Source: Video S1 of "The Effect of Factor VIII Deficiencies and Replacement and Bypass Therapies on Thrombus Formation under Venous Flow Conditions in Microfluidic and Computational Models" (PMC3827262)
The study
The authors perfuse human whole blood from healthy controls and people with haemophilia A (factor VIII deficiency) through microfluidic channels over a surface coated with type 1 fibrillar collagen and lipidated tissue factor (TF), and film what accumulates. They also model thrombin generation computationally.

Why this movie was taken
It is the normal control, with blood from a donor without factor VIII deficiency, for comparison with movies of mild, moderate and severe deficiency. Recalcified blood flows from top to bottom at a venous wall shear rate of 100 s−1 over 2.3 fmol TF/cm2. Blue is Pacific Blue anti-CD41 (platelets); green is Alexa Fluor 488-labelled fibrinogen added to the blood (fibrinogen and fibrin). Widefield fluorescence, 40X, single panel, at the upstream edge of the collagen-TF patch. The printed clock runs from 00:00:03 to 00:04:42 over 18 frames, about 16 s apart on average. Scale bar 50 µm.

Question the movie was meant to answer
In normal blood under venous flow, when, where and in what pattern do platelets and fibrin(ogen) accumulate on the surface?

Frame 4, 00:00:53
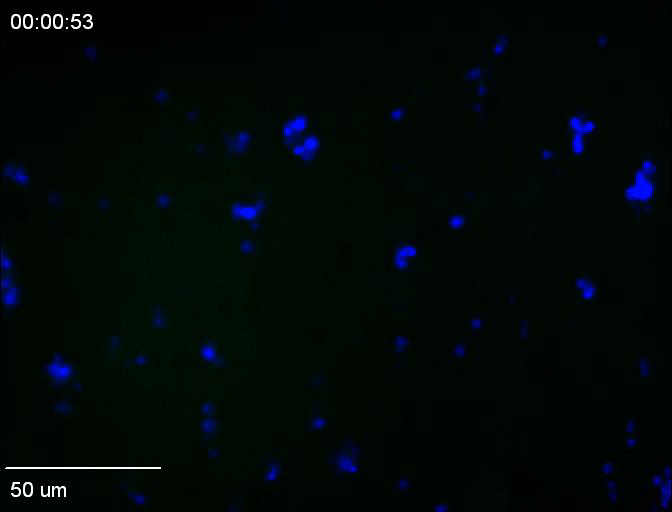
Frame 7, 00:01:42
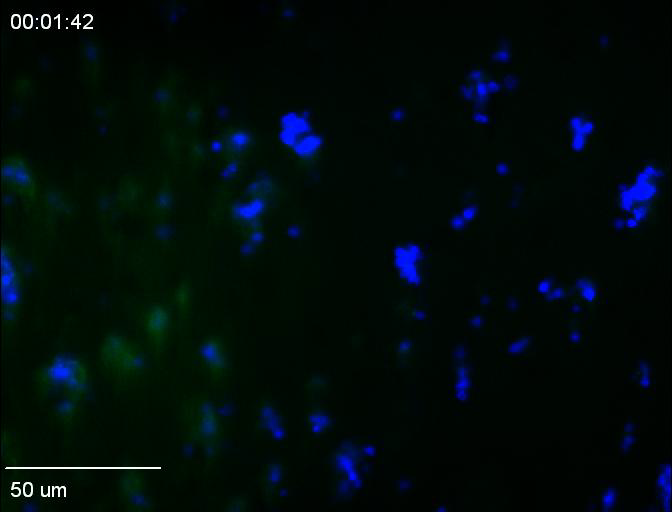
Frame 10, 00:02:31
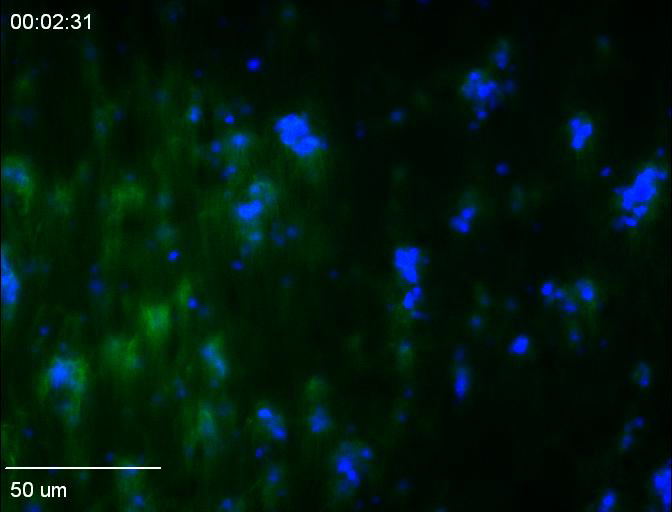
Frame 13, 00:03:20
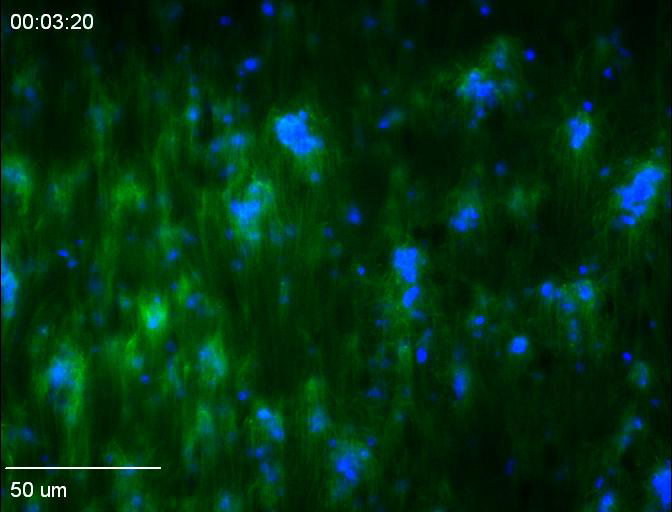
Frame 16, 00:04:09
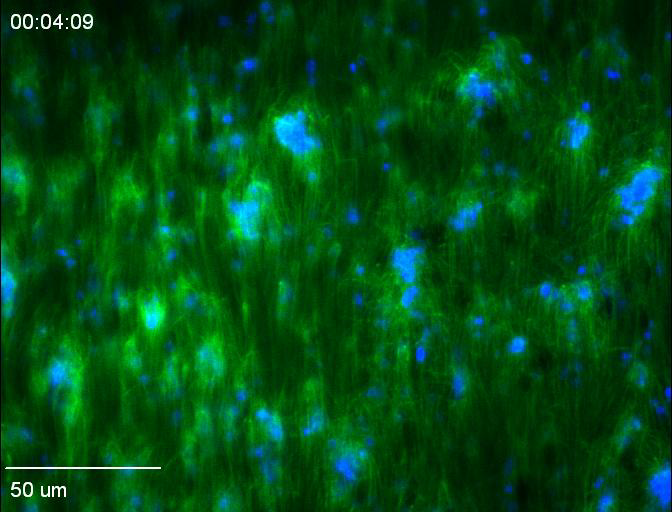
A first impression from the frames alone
The strongest fibrin foci grow from dim, diffuse CD41 deposits, not from bright compact aggregates. Faint, soft-edged CD41 spots at lower left (frames 4-6) gain fibrin(ogen) among the first sites, and one becomes among the brightest fibrin foci by frames 16-18. Compact aggregates with saturated CD41 signal stay nearly fibrin-free for one to two minutes longer. A fibrin islet with little CD41 also appears at centre right from about frame 13, so the pattern is not limited to the left half. In other work, strongly collagen-stimulated platelets can become procoagulant, balloon, expose phosphatidylserine and lose active αIIbβ3. These foci might be such cells, TF-rich spots, unlabelled cells carrying TF, or simply platelets out of focus. This separates local platelet state from the regional left-right delay.

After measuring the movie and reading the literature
A few dim platelet spots clot early
In this one movie two faint, blurry platelet spots gain fibrin as early as a bright clump beside them, but most faint spots do not, and across the field brighter or larger clumps tend to gain it earlier.

The claim was that the strongest fibrin foci grow from dim, diffuse platelet deposits, not from bright compact aggregates. The tests that would settle the cause (focus stack, annexin A5, leukocyte and TF labels) cannot be run on these files. The first reader's own refutation test, brightness against onset within a region, can, and it came out against the claim.

Two dim deposits at lower left are indeed the earliest of 66, but a bright aggregate beside them starts within a quarter of a frame interval. Dim deposits starting before the earliest bright one number 2 of 13 at left, 0 of 6 in the middle and 0 of 14 at right, and bright medians are earlier in all three bands. After spatial adjustment brighter goes with earlier (rho -0.46). Signs agree in the mild and severe movies; the moderate one is not significant. The slow aggregates lie at right, so the quoted delay is regional.

Several measurements lean the other way. Six of the ten earliest deposits are dim, which is about their base rate; the dim spot at (158,321) ends first of 66 in local fibrin excess. Picking foci by green instead, 6 of the 10 brightest had low early CD41. Such foci are still enriched for early platelets over random points, and 17 of 20 carry strong CD41 by the end, so many gained platelets later. The leading spot did: a bright platelet lands between frames 10 and 11, after fibrin was already ahead. Softness favours early onset at left but not after spatial adjustment. In small deposits alone the brightness trend is not significant, so I claim platelet amount, not brightness itself.

Softness may be optical: spots are wider at left, and the leading spot is typical for its column. The second dim spot is not; it has half the usual signal. Column texture and two other movies give no independent support. Blur is therefore inferred.

What remains is a minority of early, CD41-poor foci, untested as to cause. Focal procoagulant sites are established; the nearest opened paper is PMC2861630, with the mechanism reviewed in PMC7062866. The source paper reports fibrin on and around aggregates first, then field-wide; Figures 1, 2, 3, 6 and 7 contain no per-deposit timing. The rule is scored not real, the two spots real but ordinary, interest low. All counts come from one field of one control donor.

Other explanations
1. Procoagulant or balloon platelets at the dim foci, about 12%. For: known on collagen; two dim spots lead the list; CD41-poor foci recur in S2. Against: no PS label, no balloon resolved; anti-CD41 is not described as activation-specific; no population link in 4 movies. Untested directly.
2. TF- or collagen-rich spots, about 15%. For: onset depends on position; some sites with early CD41 near background reach high green. Against: TF and collagen not imaged. Untested.
3. Unlabelled cell such as a leukocyte, about 5%, mainly the round S2 focus. No label. Untested.
4. Codec or bleed-through, about 3%. Saturated blue gives blocky texture in green, but dimB's blue stays 20-30 while green rises to 132.

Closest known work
Nearest opened: PMC2861630, human blood with TF at 200 s-1; PS-exposing platelets bind FXa at punctate sites, PS matters for fibrin, fibrin(ogen) spreads over the thrombus. Same: focal start then spread. Differs: fibrinogen surface, annexin A5, no CD41 brightness v onset.
PMC7062866 (opened): review; PS platelets on collagen balloon, inactivate alphaIIbbeta3 and sit apart from aggregates. The proposed mechanism.
PMC7368055 (opened): with TF, platelet aggregates precede fibrin. Agrees with the trend here.
PMC8745329 (not opened): collagen/TF pathway timing.
Left as new: only a per-deposit count in one control movie, with two early dim exceptions.

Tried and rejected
Drift and repeats: none. Edge sharpness: softer is earlier at x<220 (rho 0.55, p=0.013) and over the field (0.33, p=0.007), which favours the first reader, but it is near zero at x 220-450 and not significant after spatial adjustment (0.16, p=0.19). Deposit age: no link. Illumination normalisation and small deposits only: same sign, weaker. Green-first selection with a random null: run because it could have rescued the claim; foci are enriched for platelets, with many dim early. Positive check: the onset measure recovers the visible left-right delay. Leukocyte/TF literature: nothing closer.

